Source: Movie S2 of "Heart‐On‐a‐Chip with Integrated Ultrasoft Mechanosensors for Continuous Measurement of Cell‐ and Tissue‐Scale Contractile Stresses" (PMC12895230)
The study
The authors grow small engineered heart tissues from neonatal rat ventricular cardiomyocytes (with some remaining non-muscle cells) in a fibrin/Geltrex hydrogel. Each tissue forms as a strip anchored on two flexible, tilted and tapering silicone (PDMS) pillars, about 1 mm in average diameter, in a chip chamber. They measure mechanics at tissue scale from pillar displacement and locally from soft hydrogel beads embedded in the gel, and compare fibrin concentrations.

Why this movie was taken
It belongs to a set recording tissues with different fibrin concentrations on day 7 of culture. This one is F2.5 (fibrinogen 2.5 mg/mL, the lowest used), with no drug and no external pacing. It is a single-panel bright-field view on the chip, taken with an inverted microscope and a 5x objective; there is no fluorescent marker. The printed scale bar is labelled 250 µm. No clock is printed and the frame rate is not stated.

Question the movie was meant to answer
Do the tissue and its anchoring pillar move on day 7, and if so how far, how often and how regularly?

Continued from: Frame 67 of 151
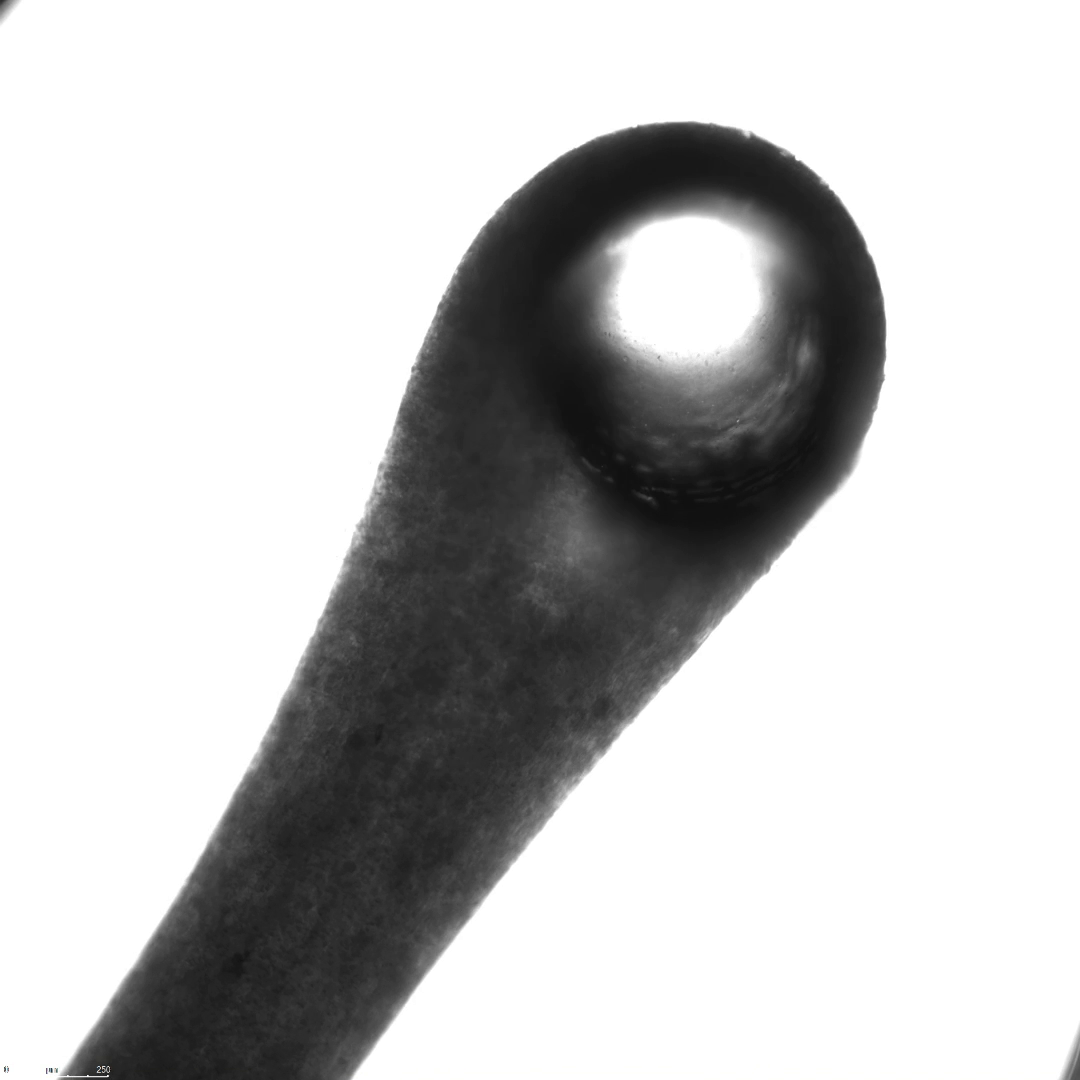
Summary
This rat heart tissue, strung around a flexible silicone pillar, beats on its own. Presumably, spontaneous action potentials spread through gap junctions, calcium drives myosin, and shortening muscle bends the pillar. As calcium is cleared, the loaded pillar recoils and re-stretches the muscle.

The notes follow six twitches through frame 67, peaking near frames 3–5, 15, 27, 38–39, 50 and 62, with the pillar back at rest near frames 10, 20–22, 32, 45, 55–57 and 67. The same beat continues to frame 150, about 13 twitches in all. In each, tissue far down the strip and the collar first move together away from the pillar's rest side by about 16 µm. The pillar-side segment then shortens and swells while the pillar bends. The distant tissue then returns first, while the pillar is still held near full pull, and the pillar-side tissue slims last. Frame 1 already shows the early displacement with the opening at rest, so the first twitch was just beginning there. Pull and recoil stay similar, without visible fatigue or residual shortening.

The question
Yes, both move. Per beat the collar travels about 33 µm, the pillar's opening about 45–50 µm (somewhat more or less depending on which edge of its blurred rim is followed) and its strip-side wall about 25 µm, while the chamber walls stay fixed. Beats recur about every 11.7 frames at first and about 12.0 near the end, a regular rhythm that slows by only 2–3%. No missed or extra beat is evident. The movie answers distance and regularity but gives no certain rate, because the frame rate is unstated. If it plays in real time at 30 frames per second, the rate is about 2.5 Hz; other rat engineered heart tissues beat at 4.4–4.6 Hz within bursts, but under epinephrine [PMC4160570]. Each exposure is held for two or three frames, so a beat is sampled fewer than five times and small irregularities could be hidden. Frames 35 apart match because three beats nearly equal 14 exposures; the match drifts later, so the clip is not a loop.

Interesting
First, the distant tissue leads the pillar's opening by about an eighth of a beat in the rise and relaxes ahead of it too. I am confident of the order, not the cause. Activation may start far from this pillar, or muscle there may be stronger or faster and stretch the pillar side first. At real-time 30 frames per second the lead would be about 50 ms; conduction in fibrin-grown rat heart muscle (20–170 cm/s) [PMC12004971] would cross the roughly 2 mm in view in about 10 ms or less, so a mechanical difference would then be likelier. Fast calcium or voltage imaging of the whole strip, with pacing from each end, would separate these.

Second, one flank bulges about 35 µm at each peak and the other only about 15 µm, and the strip farther down swings about 15 µm sideways. Muscle density or alignment may differ across the strip. The opening moves almost straight along the strip's axis, which makes off-axis bending of the tilted pillar less likely. Staining for α-actinin and vimentin, and local bead stresses, would test this.

Third, the pillar rests for only about a quarter to a third of each beat. Calcium clearance may be slow, as in immature cells, or pacemaking fast relative to the twitch. I am moderately sure of the short rest. Calcium transients with known timing, slower rhythm or SERCA modulation would help.

